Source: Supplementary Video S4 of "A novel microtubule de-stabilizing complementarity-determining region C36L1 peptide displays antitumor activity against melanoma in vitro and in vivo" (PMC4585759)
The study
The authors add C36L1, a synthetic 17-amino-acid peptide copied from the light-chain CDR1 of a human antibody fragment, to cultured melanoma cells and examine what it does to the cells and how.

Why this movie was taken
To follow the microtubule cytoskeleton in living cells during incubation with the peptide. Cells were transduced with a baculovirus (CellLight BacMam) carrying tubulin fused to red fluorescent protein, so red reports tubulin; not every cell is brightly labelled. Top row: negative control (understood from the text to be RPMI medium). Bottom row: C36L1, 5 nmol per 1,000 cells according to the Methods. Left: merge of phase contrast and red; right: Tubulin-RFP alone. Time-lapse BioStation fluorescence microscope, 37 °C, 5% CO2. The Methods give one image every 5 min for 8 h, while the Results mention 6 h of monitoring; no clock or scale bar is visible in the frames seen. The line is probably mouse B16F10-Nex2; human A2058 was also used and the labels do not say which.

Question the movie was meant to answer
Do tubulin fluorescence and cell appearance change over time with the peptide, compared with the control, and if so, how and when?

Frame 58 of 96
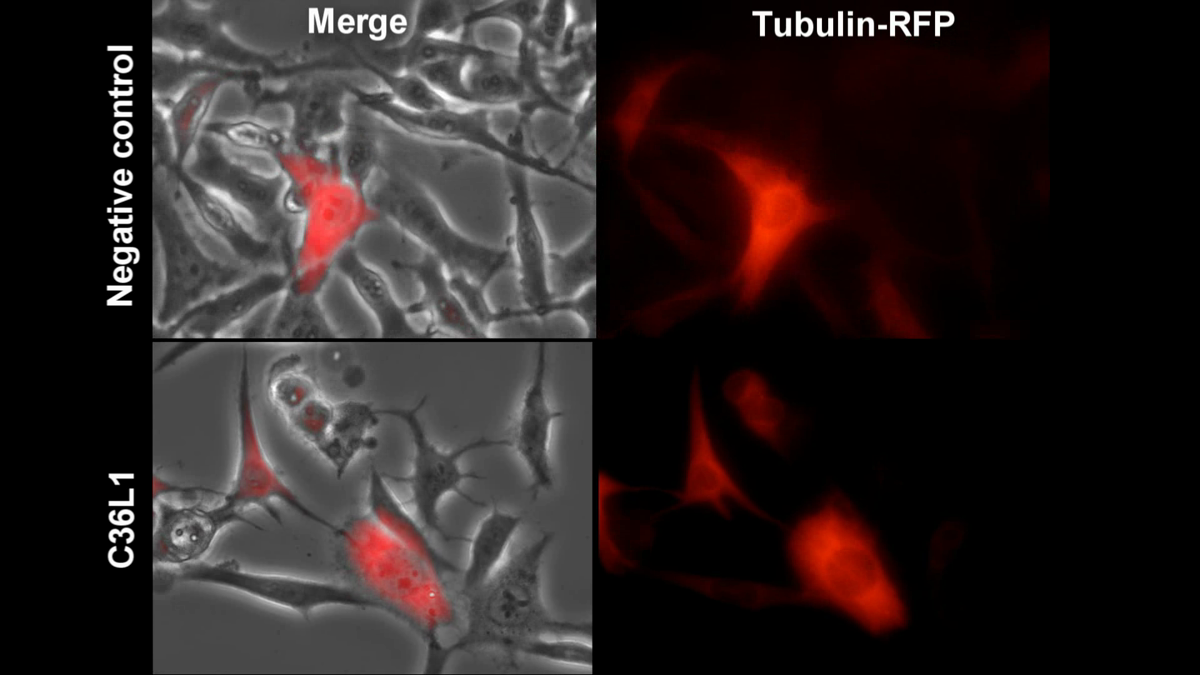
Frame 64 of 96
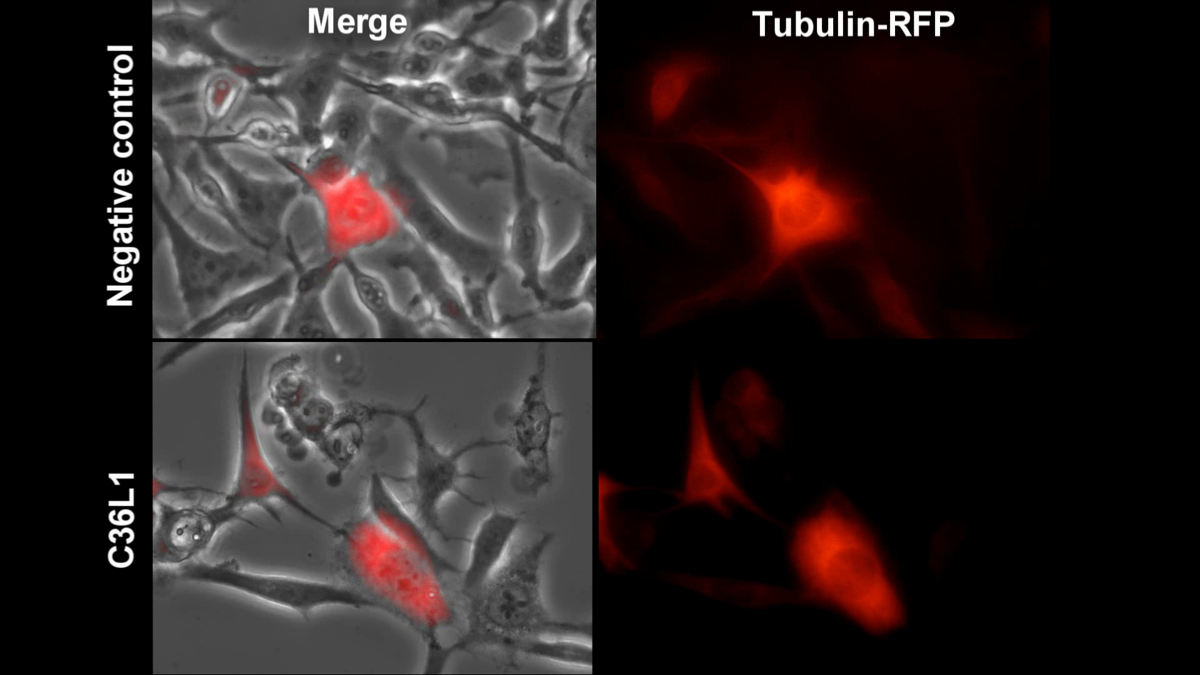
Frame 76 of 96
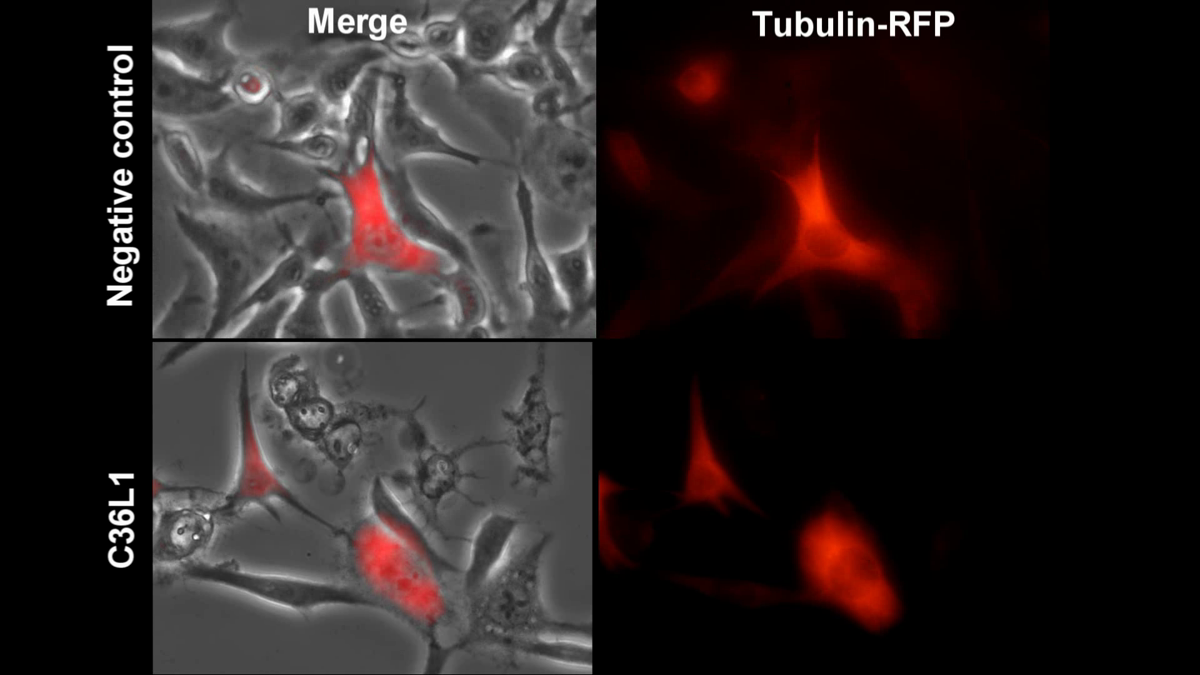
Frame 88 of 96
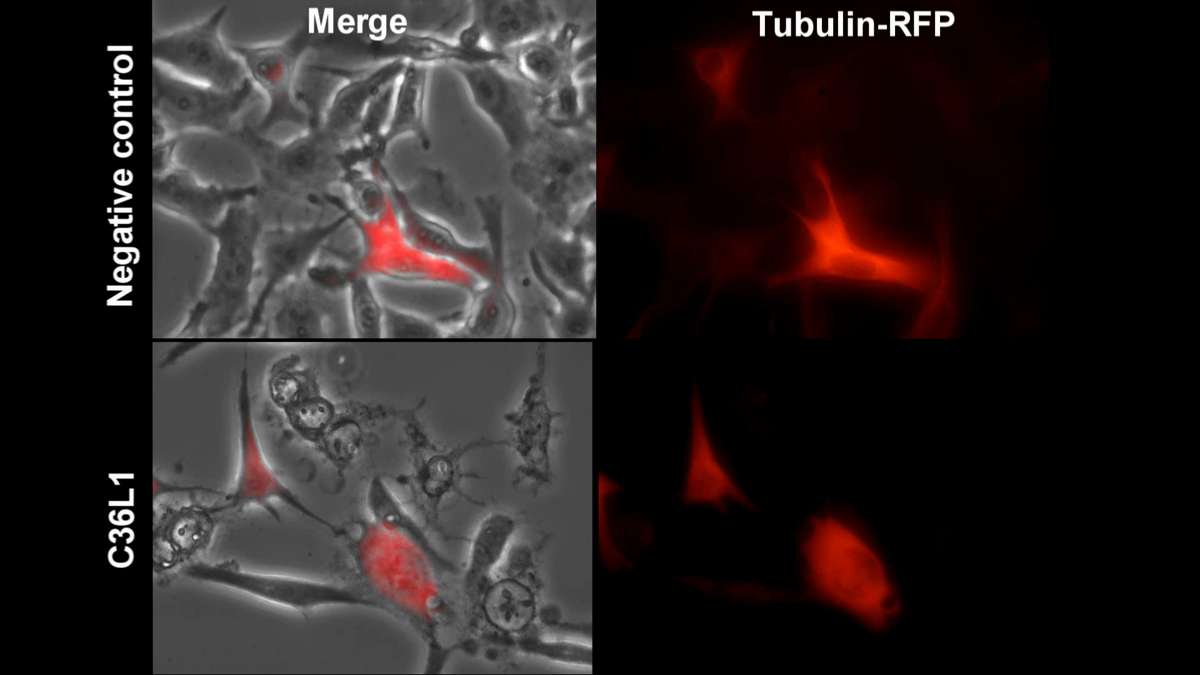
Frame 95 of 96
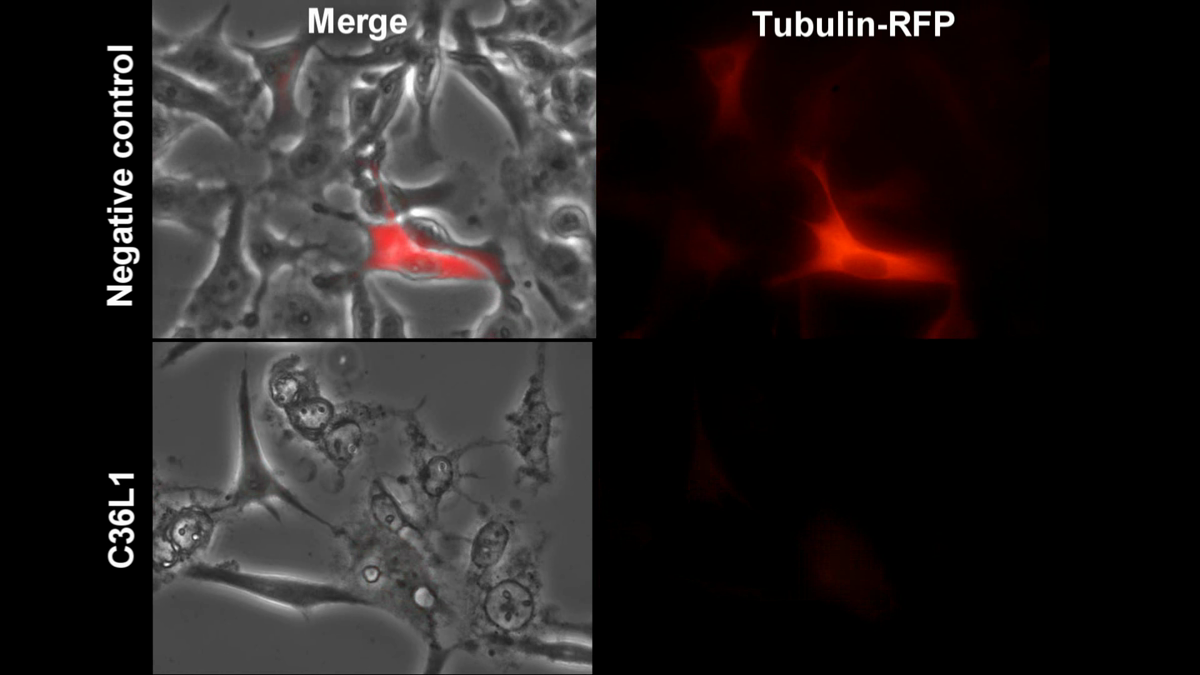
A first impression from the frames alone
Tubulin leaves the cell periphery before the large treated cell blebs. Seen: the ragged, fringed tubulin outline of the early frames becomes a smooth, shrinking oval, while phase contrast still shows a granular margin attached outside it. Visible blebs come later, near frame 88. Established: spread edges are normally supplied with microtubules, and losing them can release contractile signalling. Inference: microtubules may shorten, or cytoplasm may drain from the margin, before the membrane fails. Neither is resolved here, and display clipping would also remove thin regions first.

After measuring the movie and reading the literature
Dying melanoma cell pulls in its edge early
In one peptide-treated melanoma cell the tubulin glow withdraws from one side well before the cell blebs, and that side changes in phase contrast at about the same time, which fits a shrinking cell body leaving a thin footprint better than microtubules leaving an intact edge.

In the treated field of S4 one large tubulin-RFP cell (1 of 1 that bright) loses its outer tubulin well before it blebs. Measured against the cell's own brightness, the half-maximum area falls 34% from frame 47 to 86. The west edge retreats about 15 px, the south-east tip 13, the north-east 6. Blebs appear near frame 88. Withdrawal begins before the first reader's frame 58.

What speaks against making much of it comes first. The decisive tests, a free cytosolic protein and resolved microtubules in unclipped data, cannot be run. Shrinkage is not specific: the control cell's area falls 12%, the unblebbed triangular treated cell's 22%, and a DMSO cell's in S5 65%. The tubulin lost at the edge does not reappear centrally: summed signal falls 37% while the bright level hardly changes, so leakage, bleaching or display offset must contribute. The background is clipped, and the smaller north-east and south-west shifts nearly vanish if 60 grey levels are restored.

The west and south-east withdrawal survives these checks. Pixels starting at equal brightness end at 83 in the triangular cell, 44 on this cell's north-east side and 4 on its west side, which no common dimming can produce. The field does not drift.

What leaves the edge? In the west strip phase contrast changes from grey to bright and grainy as tubulin goes; seven of eight blocks agree, one does not. A dark body edge with a halo forms at the tubulin boundary. That fits a shrinking body leaving a thin footprint better than an unchanged margin emptied of microtubules. But the strong correlation is between slow ramps, the south-east tip shows no phase change, and the order cannot be resolved: phase lags by one distinct image with a range spanning zero. Bleed-through is too weak to explain the change.

The one treated bright cell in S5 repeats it, area down 26% before abrupt loss, with the body edge following and fibres left behind, though its phase rise is small. Two treated cells in all; no scrambled-peptide movie.

The paper plots only total fluorescence (Fig. 6A) and attributes its fall to microtubule de-stabilisation. The nearest paper, on the sibling peptide Rb44, already reports tubulin loss, shrinkage and pseudopod retraction. Retraction after microtubule loss is known in dendritic cells. What remains is a timing detail in one cell, and a caution that shrinkage and leakage may contribute to plotted tubulin loss. Cause is untested.

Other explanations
(1) Microtubules shorten inside an otherwise intact margin and so trigger contraction: about 15%. For: paper reports tubulin binding, impaired polymerisation in vitro, raised RhoA; central signal does not rise as pure retraction would predict. Against: W margin does not look unchanged; phase lag behind tubulin is 3 movie frames (one distinct image), bootstrap 5-95% range -3 to 12, which includes zero, so order is undetermined; free tubulin would stay in an intact margin (inference).
(2) Display clipping, background fall or bleaching as the main cause: about 10%. For: treated background is clipped, summed red falls without central gain, NE and SW shifts mostly vanish with 60 levels restored. Against: side-specific loss at equal starting intensity; W and SE shifts survive.
(3) Ordinary shape change, phototoxicity or general dying, not peptide or microtubule specific, as the trigger (overlaps the best explanation, which is about what moves; not additive). For: control -12%, triangular cell -22%, DMSO cell -65%. Against: the single control cell keeps remodelling without steady collapse, and treated neighbours bleb from about f57-64.
(4) Focus or stage drift: about 2%. Registration shift 0.1 px or less; focus was only judged by eye.

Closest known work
Nearest: PMC6355703 (opened, passages): sibling CDR peptide Rb44 in B16F10-Nex2, CellLight tubulin, BioStation; reports falling tubulin fluorescence and, separately, shrinkage, blebs and rounding with pseudopodia retraction. Left as new here: only the order within one C36L1-treated cell (edge withdrawal with a phase footprint, then blebs).
PMC5713361 (opened): review; cell contraction in apoptosis, with early microtubule depolymerisation in one route. Differs: genotoxic drugs.
PMC7265309 (opened): local microtubule depolymerisation causes local retraction via RhoA/Lfc; the proposed mechanism shown in migrating dendritic cells, not dying melanoma.
PMC7339229 (opened): microtubule depolymeriser causes blebbing via GEF-H1/Rho/ROCK in endothelium; no edge withdrawal in passages read.
PMC5974174 (opened): C36L1 binds CD74 on macrophages and dendritic cells; no tubulin edge data found.

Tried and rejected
Single global display or bleach mapping and a single clipping offset; stage drift; bleed-through as full cause of the phase change. Boundary smoothing: weak. Tubulin leading phase: not resolved, bootstrap includes zero. C36L1 specificity of shrinkage: not supported, DMSO cell -65%, control -12%. Pure redistribution to the centre: not supported, sum -37% without central gain. SE tip and one of 8 W row blocks do not show the phase change. S5 strip phase rise small. Adding up 0.25-threshold areas in S5 and early control frames is unreliable because neighbours merge. No absolute clock: 32 distinct images do not fix the interval.

